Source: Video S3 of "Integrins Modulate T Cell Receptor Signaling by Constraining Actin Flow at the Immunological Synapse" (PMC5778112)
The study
The authors let T cells spread on surfaces coated with an antibody that triggers the T cell receptor (anti-CD3, OKT3), with or without ligands for integrins, and film the actin network at the contact face, which stands in for the immunological synapse. ICAM-1 is the ligand of the integrin LFA-1; VCAM-1 is the ligand of VLA-4.

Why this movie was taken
It is one condition in a side-by-side comparison of coatings. A Jurkat T cell (human T lymphoma line) stably expressing GFP–actin (green) spreads on glass coated with immobile anti-CD3 plus ICAM-1. Single panel, spinning disk confocal, viewed at the coverslip; each frame is a rendered stack of three planes 0.25 µm apart. By the methods, filming began 3–5 min or more after adding cells, with stacks every 1–2 s for 4 min; the exact interval of the frames in this file is not known. Playback is 20× real time. No clock is printed. Scale bar 10 µm.

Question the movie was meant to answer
How does the actin network move across the contact face, in which direction and how fast, when ICAM-1 is present together with anti-CD3?

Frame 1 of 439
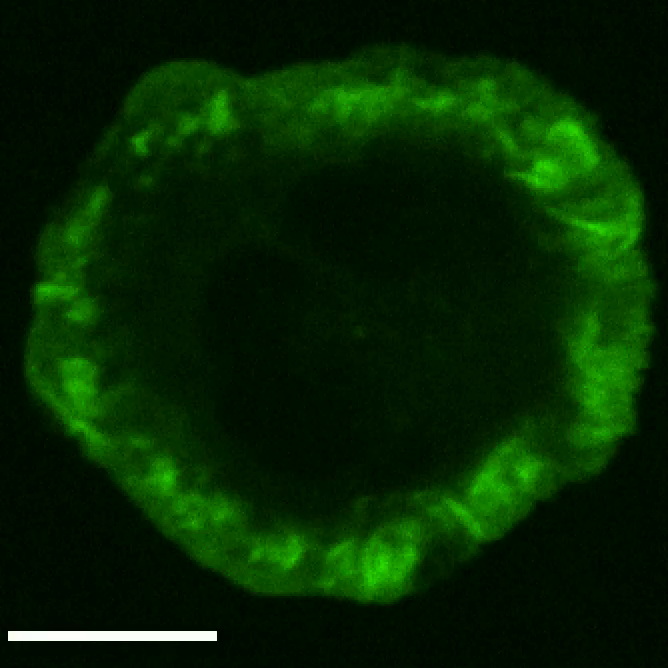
This Jurkat T cell has flattened against immobile anti-CD3 and ICAM-1, building a stand-in for the immunological synapse. In T cells generally, triggered receptors signal through ZAP-70, LAT and SLP-76 to Vav, Rac and WAVE. These drive Arp2/3 to nucleate branched actin at the edge. Polymerisation against the membrane, with myosin II pulling further in, sends the network toward the centre, where it disassembles. LFA-1 bound to ICAM-1 can couple to that network through talin, so immobile ligand could act as a clutch, resisting flow while the moving actin tensions the integrin. The movie asks how actin moves with both ligands present.

The cell is already well spread, about 30 by 27 µm, and polarised radially: GFP–actin fills a peripheral band roughly 3–5 µm wide around an actin-poor centre, the layout of a mature contact. Broad, smooth lobes suggest sheet-like lamellipodia. Within the band, dense patches sit mostly behind a dimmer rim, and a few straight or curved bundles run across it, probably ruffles, folds or filopodium-like cores. This patchiness suggests that assembly or retention differs locally around the edge. GFP–actin reports total actin, including monomer, and one frame cannot reveal flow direction or speed.

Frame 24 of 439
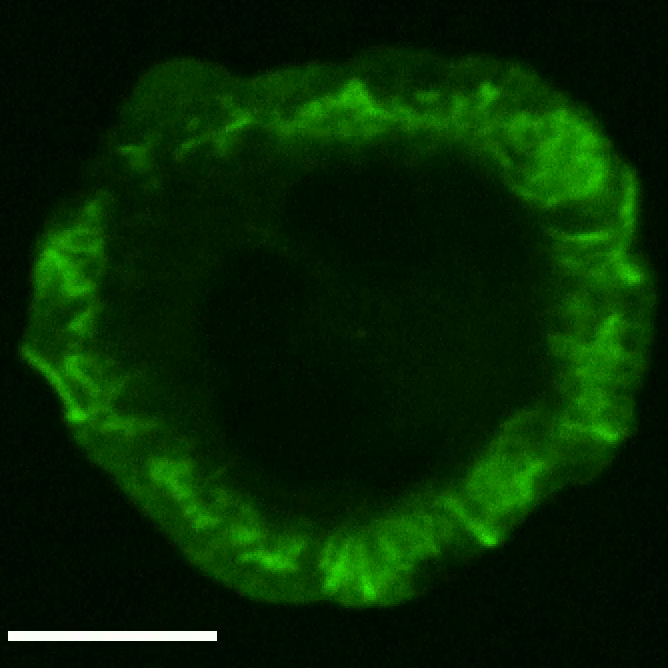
The T cell holds its spread area while its peripheral actin network flows steadily toward the center. Patches and bundle texture move inward by about 0.6 µm around nearly the whole rim, yet the outline stays within about 0.6 µm of where it was. New assembly at the edge, probably Arp2/3-driven, must therefore replace what leaves, and the network must be taken apart where it fades at the inner margin. The lower right lags: dense actin there barely moves and one bundle even reaches outward, so drag or assembly differs locally.

The flow carries structures that also change shape. At the upper right, two dense patches fuse into one mass with a curved inner margin as they move inward, while an arc sharpens along the cell edge. Beneath the upper-left lobe, patches narrow into thin strands as they drift deeper. On the left, a convex edge segment pulls in by about 0.5 µm to a slightly concave line as an actin cable sharpens along it, probably under tension between two adhesive points. Myosin II may supply that tension, but it is unlabelled.

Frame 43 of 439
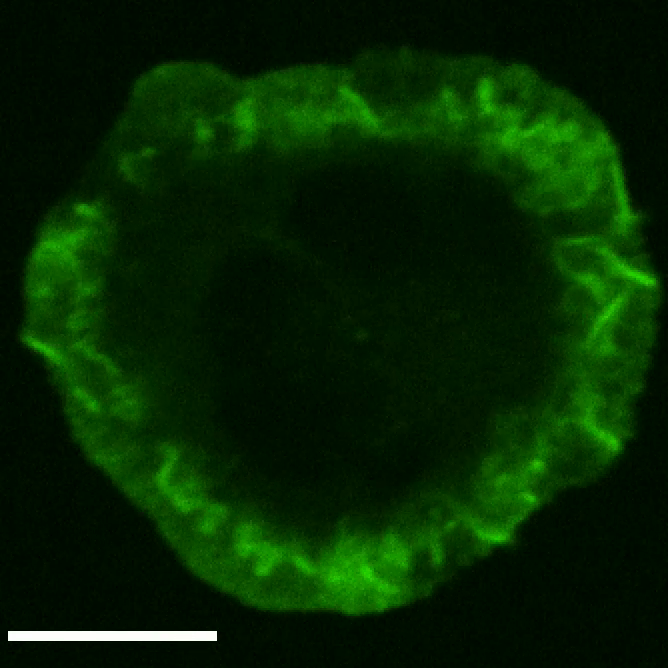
The T cell keeps its actin flowing inward, by about 0.5 µm over this interval, while part of the diffuse meshwork condenses into discrete bundles. On the right flank, a blunt patch at an edge spike lengthens into a bright oblique bundle that joins the older bundle in a V. Just below, another diffuse patch condenses into a short rod. Filaments are probably being gathered by crosslinkers or myosin II, although folding membrane could look similar. The dense upper-right mass loosens as it moves inward by about 0.4 µm and its curved inner margin fades, as expected if disassembly follows transport.

At the left edge, the cable's outer tip stays nearly fixed while the rest swings inward and leaves a thin actin sheet outside it. That suggests an anchored end, perhaps held by LFA-1, on a network that otherwise moves. Such held points sit in a coherent inward sweep, slowest at the lower right; only the missing frame interval keeps it from being given a true speed.

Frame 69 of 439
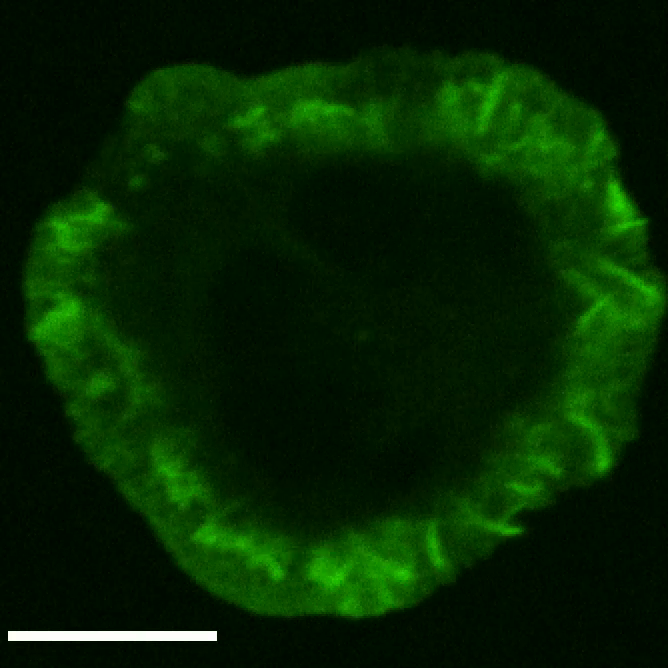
The T cell moves its peripheral actin inward by about 0.6 µm while structures at the edge form, load and dissolve, so its anchored cables now prove temporary. On the upper right flank, the thin edge cable shortens from its upper end while its lower end flares, first into a spike and then into a dense wedge. Renewed Arp2/3 assembly, or slack cable and membrane gathering at an LFA-1-rich foothold, could each do this. The left cable likewise dissolves into a broad patch and loses its sharp tip, and that patch then starts to travel inward, so the anchor inferred earlier was short-lived.

Behind the upper-right edge, the dense mass keeps dimming as it is carried toward the inner margin, where the network probably disassembles. Nearby, a short rod roughly doubles in length into a nearly radial bundle, its inner end extending toward the center. On the right flank, the V's upper arm keeps its outer tip at the edge even as most of the band moves past. A bundle lying along the flow can look still if it grows at its outer end as fast as it is drawn in. Transport is weakest at the lower right.

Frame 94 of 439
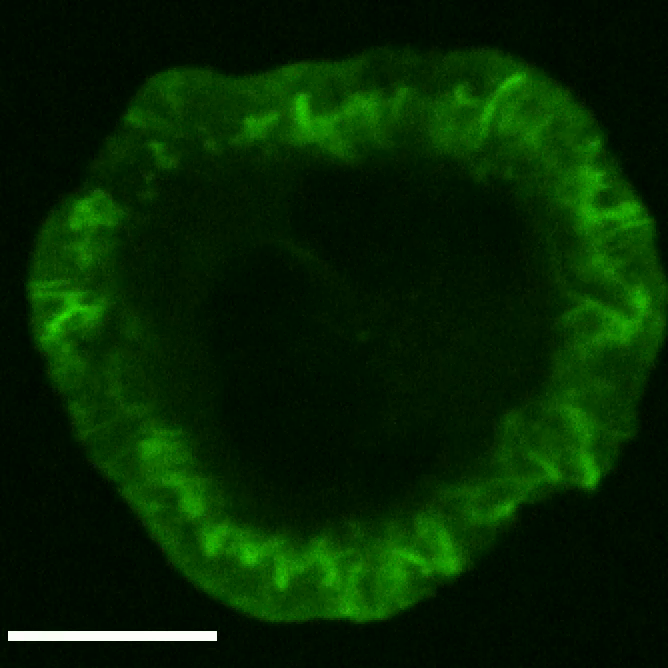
The T cell shows on its upper right flank how inward flow carries away actin gathered at the edge. The dense wedge leaves the margin, opens into a hook and travels about 1.3 µm toward the center, while a dim actin sheet fills in outside it and the edge holds or advances slightly. Inward displacement behind a non-retracting edge is what retrograde flow fed by new edge assembly should produce, probably Arp2/3-driven. The same motion runs round most of the rim at about half that distance: on the left, the former cable's patch moves inward by almost as much as the wedge. Only the lower right still hardly moves.

Edge structures are reworked within this flow. The V's tip thickens and its arms blur together, and this part of the margin now bulges past the limit of the view. Near the top right, the radial bundle persists, bending and extending outward while its inner end stays where the network fades, as a bundle renewed at its tip and dissolved at its base would do. Elsewhere, broad patches break into finer structures: short, spaced rods along the lower band, and thin parallel strands with a branched bundle on the left. Crosslinking or contraction could gather them, but membrane folding remains possible.

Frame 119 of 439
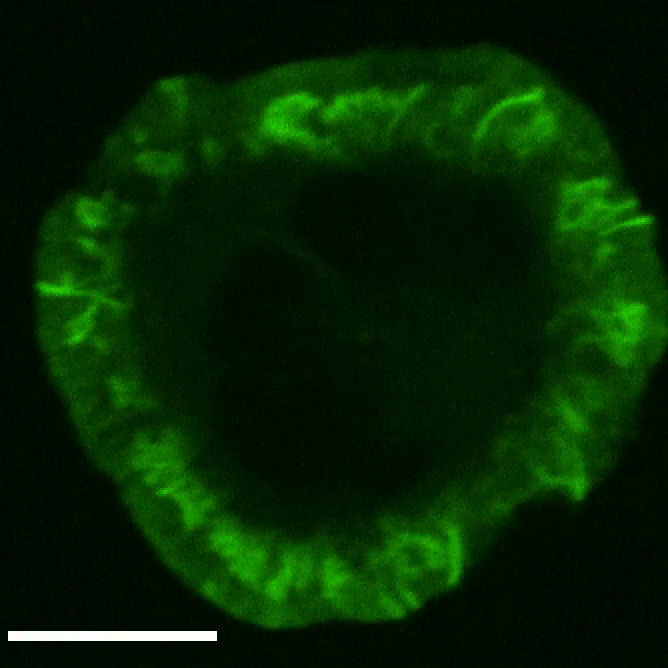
The T cell keeps feeding actin inward while neighbouring structures merge sideways within the moving band. On the upper right flank, the hook moves a further 0.9 µm toward the center and opens into roughly parallel, near-radial bundles. The left patch and the lower-left rods travel inward by about 1 µm. In the outer 1.5 µm or so, apparent movement is slower and more variable, partly because standing edge structures dominate there: one upper right bundle keeps its outer tip at the edge while its neighbours flow past. A foothold gripped by LFA-1 could do this, as could steady growth at the tip.

Two patches below the upper edge join into one dense crescent, and the paired strands on the left close into a single radial bundle reaching from the edge nearly across the band. Crosslinking or myosin II could zip filaments together this way, though membrane folding remains possible. Condensation is reversible: the spaced rods along the lower band blur back into broad clumps. At the upper-left lobe, the flank pulls in by up to 0.7 µm as actin collects at the tip and in a deeper patch, so local retraction adds to flow there.

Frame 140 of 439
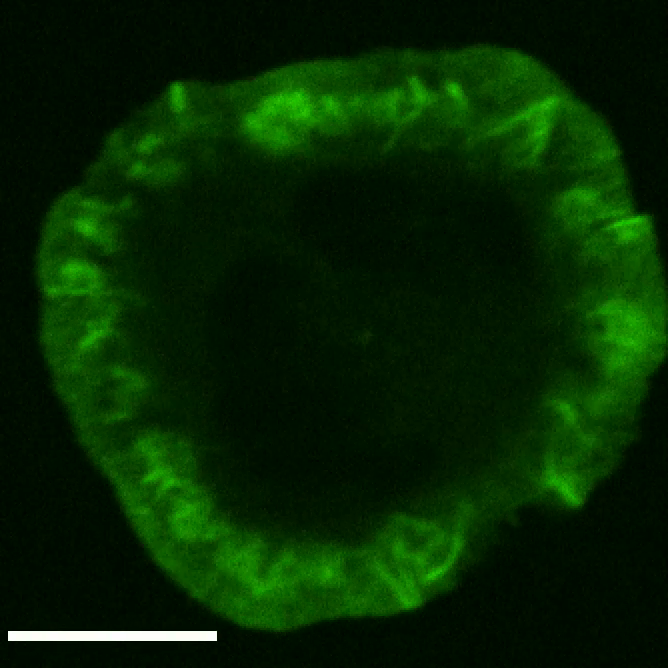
The T cell carries its recently gathered bundles inward and dissolves them, while a few edge footholds persist. On the upper right flank, the inner parallel bundles fuse and dim into a rounded patch that moves about 1 µm toward the center in this interval, as transport into a zone of disassembly would produce. The neighbouring bundle keeps its outer tip at the edge, perhaps held by LFA-1, as its inner part fades. Just above it, the edge advances by only about 0.2 µm as the actin sheet behind it fills in, consistent with Arp2/3-driven assembly that slightly outpaces flow.

Some movement is not radial. The dense crescent below the upper edge slides along the band by about 0.7 µm toward the upper left without going deeper. Near the top right, the curved bundle straightens and joins the patch beneath it as a wedge pointing outward. On the left, the zipped radial bundle thins as an arch forms beside it, so that zipping was also reversible. The upper-left margin keeps retracting, by up to 0.6 µm.

The rim brightens late in the interval while fine structures soften, so a slight focus change may exaggerate the loss of bundles.

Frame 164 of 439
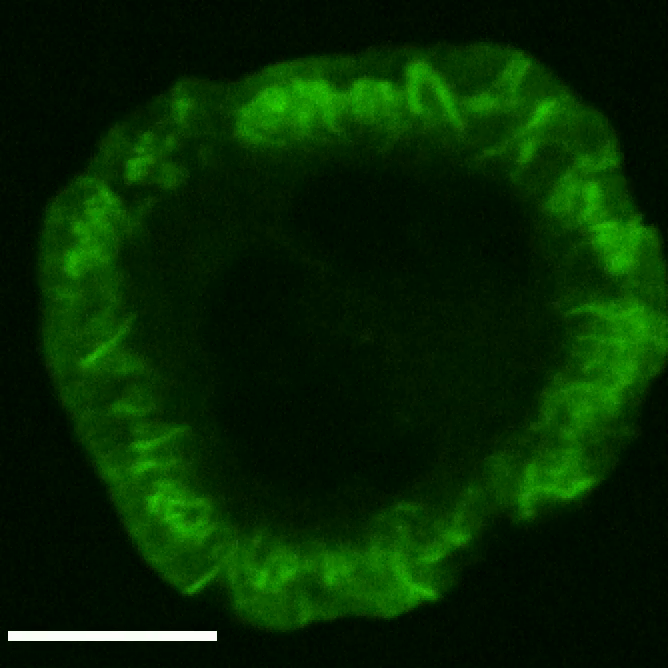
The T cell moves its actin inward around nearly the whole rim, by about 0.6 µm, while most of its outline stays almost fixed, so edge assembly keeps pace with flow. On the upper right flank, the persistent foothold fails: its thin bundle thickens into a dense wedge, then the wedge moves inward by roughly 0.5 µm and spreads along the band. This repeats the earlier load-and-slip sequence, as expected if an LFA-1 clutch holds, gathers actin and lets go, though a burst of Arp2/3 assembly could also supply the wedge. Near the top right, the outward-pointing wedge is drawn about 1 µm inward as it loosens, with the edge holding, and patches at the right edge move nearly as far. Those displacements behind a steady margin are retrograde flow rather than retraction.

Two short rods below the upper edge lengthen and join into an inverted V. On the left, the arch disappears, and thin, near-radial strands now reach the inner margin, as structures drawn along the flow would. At the lower left, a new bundle forms beside a fresh notch, probably local tension or a fold.

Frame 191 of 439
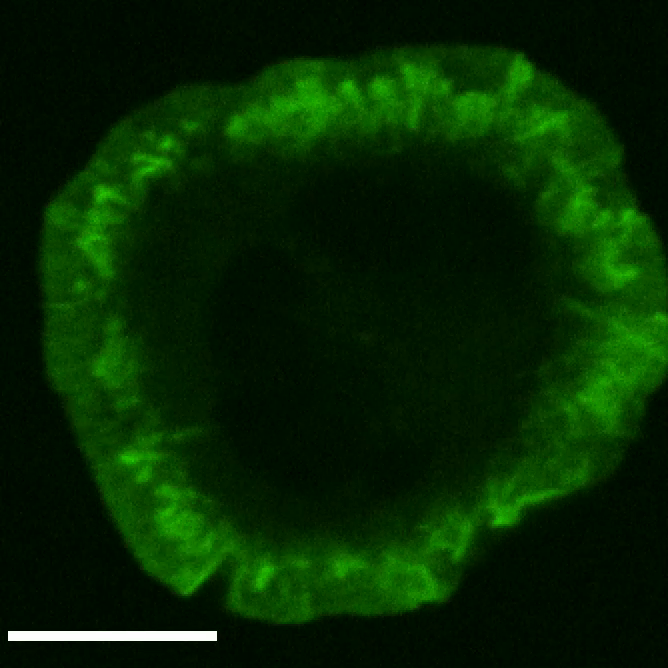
The T cell sustains inward flow of about 0.75 µm around almost the entire rim, now including the lower right, while it builds tension-like edge structures at its lower corners. At the lower right, a blunt patch draws out into a sharp cable along the margin, and its inner end condenses into a dense knot beside the concave edge. A cable strung between adhesive footholds would look like this. Myosin II could tighten it and LFA-1 could hold the knot, though folded membrane might also contribute. At the lower left, the notch deepens into a cleft, with the earlier bundle now lining one wall, so that bundle probably marks an edge under tension or a fold.

At the upper left, the sheet fills out the margin outside the dense patches, probably through Arp2/3-driven assembly, while the patches sharpen into short rods that are carried slightly deeper. The inverted V moves inward by about 0.5 µm and collapses into a stubby bundle and a clump, and a long bundle on the right flank fades from its outer part with its inner tip still at the inner margin. Structures thus travel inward, change shape and are lost as they go.

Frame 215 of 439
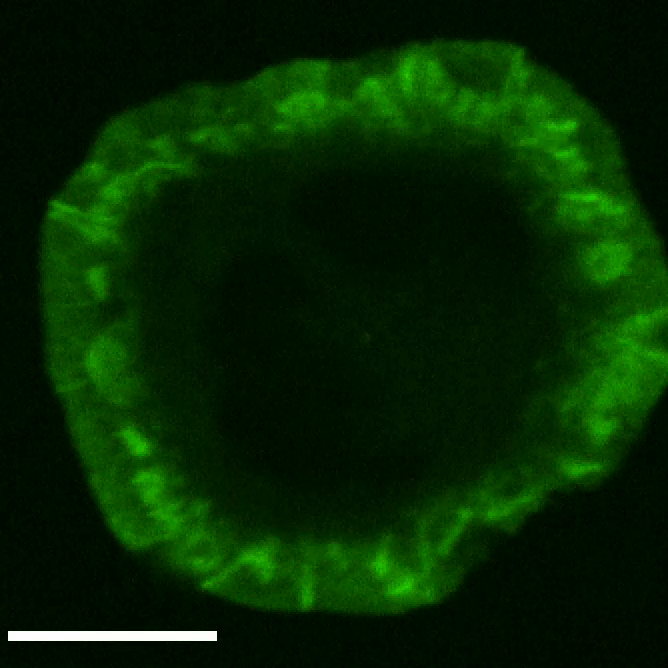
The T cell repairs its irregular lower margin, filling in the cleft at the lower left as the bundle along its wall dissolves, while inward flow goes on elsewhere. The cleft's left lip pulls back by 2–3 µm along the margin while a thin actin sheet advances between the lobes, closing most of the gap early in the interval. Loss of a tensed edge followed by Arp2/3-driven assembly would explain this, though unfolding membrane could contribute. A new bundle then sharpens along the former opposite lip, and a radial rod forms beside it with its outer end at the edge.

At the lower right, the dense knot disperses and a dim sheet fills in outside the cable, so that tension-like structure was transient too. At the upper left, a pair of bundles grows from an edge corner across the band, probably a new foothold, while deeper rods join into an arc along the inner margin. This looks like sideways gathering, perhaps by myosin II, on top of a slower inward drift of about 0.4 µm. On the right flank, a hooked patch rounds up as it is carried steadily inward by about 0.6 µm with the edge holding. That is retrograde flow, at much the pace of the band as a whole.

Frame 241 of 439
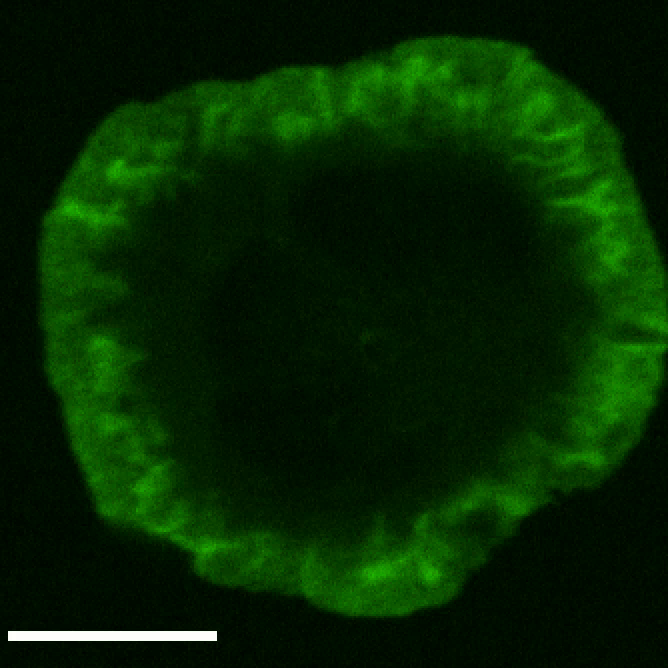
The T cell keeps its actin moving inward, by about 0.8 µm around nearly the whole rim, but loses ground along the lower-left margin it had just repaired. The edge on both sides of the former cleft pulls in by roughly 0.6–1 µm, mostly in the second half of the interval. An actin cable sharpens along the concave edge while the oblique bundle beside it blunts and fades, probably as flow and tension outpace assembly there. The neighbouring radial rod weakens into the border of a step: the edge retracts on one side while the lobe on the other holds or bulges slightly. Its outer end may mark a foothold, with LFA-1 a candidate.

On the upper right flank, short rods stretch into near-radial strands reaching the inner margin, as material drawn out along the flow would, while the rounded patch below travels a further 0.8–0.9 µm inward and disperses. The dense patch in the bottom lobe also moves deeper by about 1 µm and slightly along the band. At the right, two bundles come to line a thin actin-poor slit, perhaps a fold or local tear; their outer ends lie at the limit of the view. Compact patches on the left spread into fringes toward the center, again along the direction of flow.

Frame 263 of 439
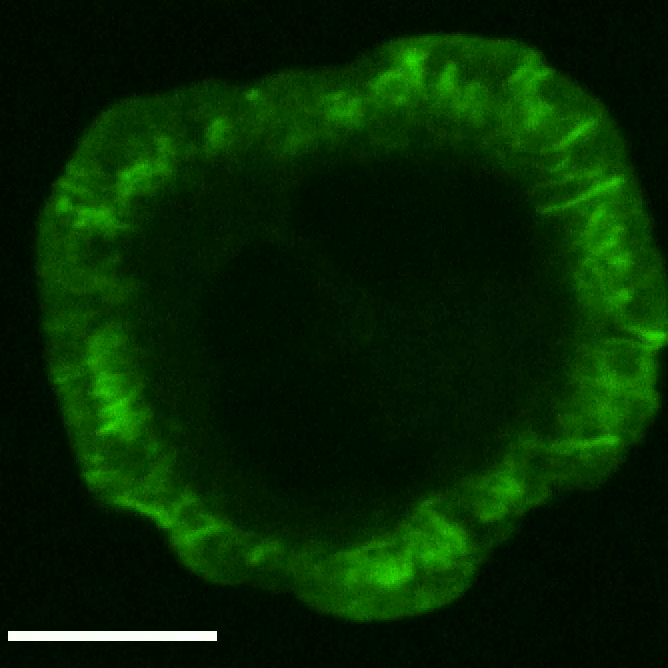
The T cell gathers peripheral actin into narrow bundles while the band as a whole continues to move inward, by about 0.6 µm. On the upper right flank, a fuzzy strand draws out into a long, straight bundle whose outer end nears the margin. At the lower right, a short rod steadily lengthens from about 2 to nearly 4 µm, extending at both ends. New growth at the outer end, with inward drawing or crosslinking at the inner end, would explain this. Sharper focus may add to the crispness, but not to the steady lengthening.

At the right, the bundles beside the slit converge early into a V with a dense tip. This favours a fold or pinched foothold over a tear, with LFA-1 possibly holding the tip, although the tip lies where the view cuts the margin.

At the upper-left corner, actin within the paired bundle drifts inward by about half a micrometre while the pair keeps its edge position, then late on it fragments with a dim sheet outside it. A standing foothold can thus hold its place while its actin moves through it. In the bottom lobe, the dense patch moves inward by nearly 1 µm. At the lower left, one corner retracts by about 0.8 µm while the rest of the edge holds or gains slightly.

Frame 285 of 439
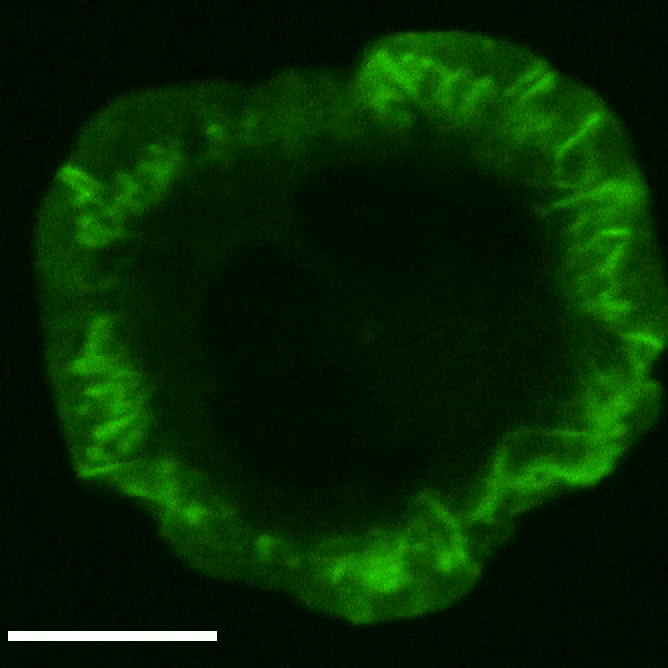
The T cell now assembles its most elaborate actin structure so far, along the lower right margin, on top of a continuing inward flow of about 0.6 µm. A short dense segment appears at the edge below the lengthened rod, spreads along the margin into a cable early on, then buckles into a wavy arc. The rod thins as it becomes the inner side of a loop around an actin-poor pocket. Part of the cable shifts inward and leaves a dim sheet outside. Buckling suggests slack or folded membrane rather than a taut cable, although local Arp2/3 assembly could also supply the actin.

At the upper-left corner, a sharp bundle forms again at the edge, slightly along the margin from the old foothold, so footholds can renew after slipping. Near the top, a dense patch moves sideways to the lobe's flank, one of the clearer movements along the band. On the upper right, the long bundle's outer end flares into a wedge while its inner end stays at the inner margin. Its neighbourhood flows inward, so the steady inner end probably marks where actin is dissolved rather than a stop to the flow. At the right, the V persists as a notch opens beside it, consistent with a local anchor, perhaps LFA-1.

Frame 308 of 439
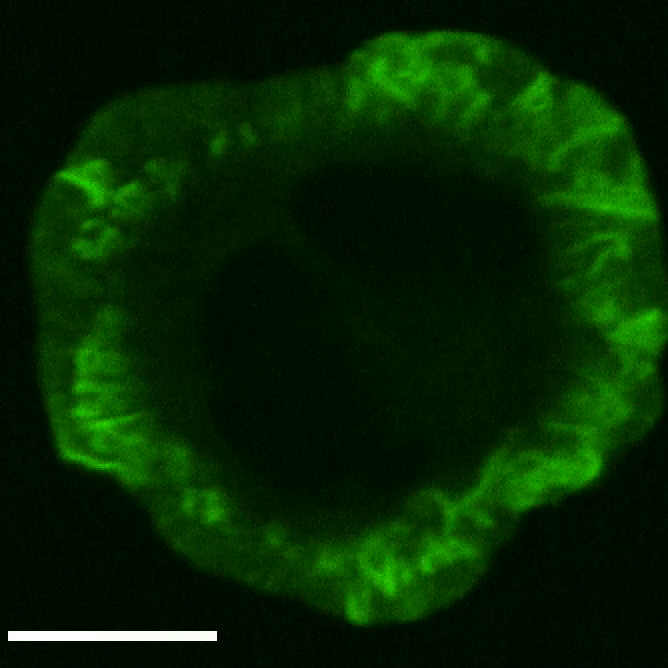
The T cell advances its edge slightly at several corners and shifts some footholds along the margin, while the network behind them keeps moving inward by about 0.6 µm. At the lower left, the corner's tip moves about 1 µm along the margin, with the edge beside it gaining up to 0.5 µm, and the inward-pointing edge bundle swings round to line the margin as a cable. Arp2/3-driven protrusion, with the bundle pivoting on or sliding past weak LFA-1 contacts, could do this. The spaced rods behind it are an exception to the flow and barely travel.

On the upper right flank, the wedge sharpens into a long bundle whose outer end slides 1–2 µm along the margin while its inner end stays at the inner margin. Above it, another bundle lengthens outward as the edge advances. At the right, the V's tip broadens into a dense wedge and the notch fills in, so this foothold is gathering actin without slipping.

At the lower right, the loop closes on its pocket and becomes a compact mass as the surrounding actin is carried inward. This supports slack or folded membrane collapsing there, although assembly may contribute.

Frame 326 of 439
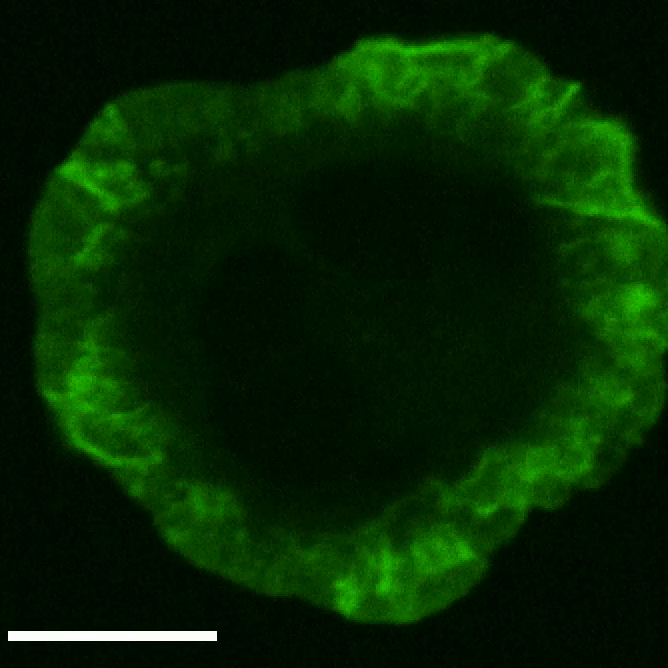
The T cell now shifts from advancing its corners to pulling in its margin between footholds, while the network inside continues inward by about 0.5 µm. Along the top lobe, a bright actin cable forms at the edge and its crest begins to draw in. On the upper right flank, the edge next to the long bundle caves in by up to about 0.8 µm, mostly in the second half of the interval, and a second cable sharpens along the concave rim. The bundle itself barely moves, its outer end becoming the tip of a spike. This is what tension between adhesive points should produce, with LFA-1 a candidate anchor and myosin II a possible puller, though weaker local Arp2/3 assembly would also let the edge retreat. Just above, a short bundle reaches the margin as a second spike.

At the right, the actin-loaded V foothold finally gives way: its wedge rounds up and shifts by roughly 0.5 µm inward and along the band. At the lower left, the corner gained earlier retracts, carrying its cable inward. The compact mass at the lower right loosens as a dim sheet appears outside it, so that collapse was reversible. Near the cables, edge retraction adds to the inward motion; elsewhere the edge holds and flow alone accounts for it.

